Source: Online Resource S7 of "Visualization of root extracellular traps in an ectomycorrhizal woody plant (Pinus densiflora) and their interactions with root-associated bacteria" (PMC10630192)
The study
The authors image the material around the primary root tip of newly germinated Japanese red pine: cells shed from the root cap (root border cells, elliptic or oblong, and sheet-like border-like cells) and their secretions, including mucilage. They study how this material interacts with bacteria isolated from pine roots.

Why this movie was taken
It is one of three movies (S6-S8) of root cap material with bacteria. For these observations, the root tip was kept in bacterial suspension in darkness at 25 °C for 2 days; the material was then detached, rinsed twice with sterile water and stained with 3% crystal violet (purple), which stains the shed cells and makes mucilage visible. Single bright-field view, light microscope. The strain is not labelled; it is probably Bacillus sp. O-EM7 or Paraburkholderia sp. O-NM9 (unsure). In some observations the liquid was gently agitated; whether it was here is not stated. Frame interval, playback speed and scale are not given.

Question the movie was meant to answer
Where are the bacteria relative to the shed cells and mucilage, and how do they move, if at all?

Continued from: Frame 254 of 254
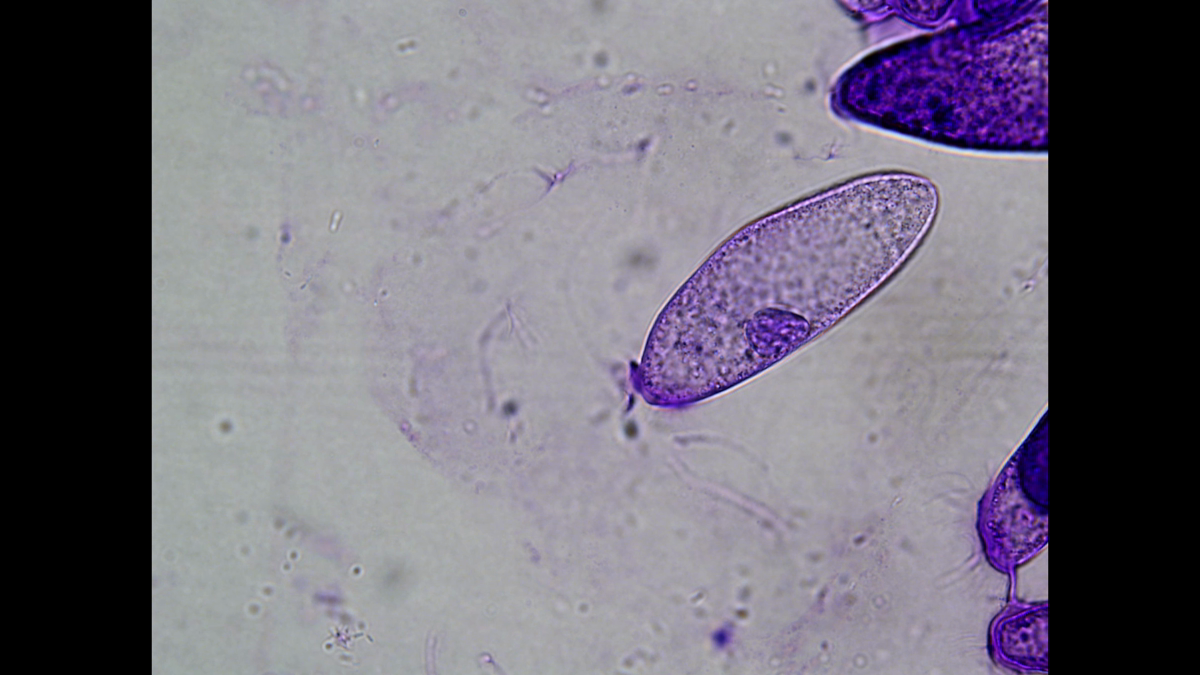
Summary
The pine root cap sheds border cells and secretes mucilage, forming a soft network that can hold bacteria beside the root. Here the network behaves as a gel tethered among the border cells. Apart from a brief nudge near frame 13, it is still until about frame 34. Its outer strands and films then swing back and forth around the cells (frames 35–66, 83–99, 114–136, 158–168 and 201–217). Between swings it creeps slowly back, and it is almost still by frame 254.

Displacement runs around the cells, neither toward nor away from them. It is greatest far out and smallest beside the cells. The gel swings to both sides of rest and repeatedly returns near its starting position, so reversing liquid probably drives it; the slow creep may be recoil. Many swings coincide with focus steps, so handling of the microscope or coverslip could have moved the liquid. The central border cell is only nudged as a whole; its nucleus and granules show no streaming, as expected if the stain killed it.

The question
The movie answers partly. Most visible rods, probably bacteria, lie outside the border cells in or beside mucilage: along the thread near the large, dark cell, around the outer edge, and in a star-like cluster by the outer film (frames 1, 206, 254). Some lie where little mucilage is stained.

Their movement is mostly passive. Rods on the thread and outer edge ride with nearby mucilage in each swing (frames 44, 121, 203–217), which makes glass adhesion unlikely for them, and they stay put or creep with the gel during rests. One lone rod beyond the stained mucilage differs: during rests it drifts against the gel's creep and turns (frames 133–157, 168–200), so it is probably free in the liquid. Flow, Brownian motion or weak swimming could explain it; no fast, directed run is seen. In pea, bacteria on DNA strands are held while untrapped ones move freely (PMC4919084). Stain may have killed the bacteria here, so the movie cannot show that mucilage immobilised live ones. Strain and speeds remain unknown.

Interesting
1. A star-like cluster survives repeated pulls. Fine rods radiate from a stained core at frames 1, 206 and 254. They could be bacteria joined by their poles or by polymer, but crystal violet needles are a real alternative. I am confident that it persists, not of its identity. DNA and lectin staining of unstained samples, with a stain-only control, would test this.

2. The gel recovers after large displacement. The outer mucilage returns without visible tearing (frames 96, 254), which could let a trap keep its bacteria in moving soil water. Tethering is well supported; elasticity is uncertain because flow reverses, though slow creep after each pull suggests it. A pale outer rod and the stained clump near it move in a nearly constant proportion, as if fixed in one gel. Controlled flow with tracer beads, before and after DNase or polysaccharide-degrading enzymes, would test this and identify what holds the gel together.

3. Border cells differ in stain and surface. The central cell is pale with a stained cap at one pole; neighbours are darker, and some carry fibrils (all frames shown). This could reflect age, vacuolation, thickness or localised secretion. The difference is clear, its cause a guess. Viability and wall-polymer labelling of cells of known age would test it.

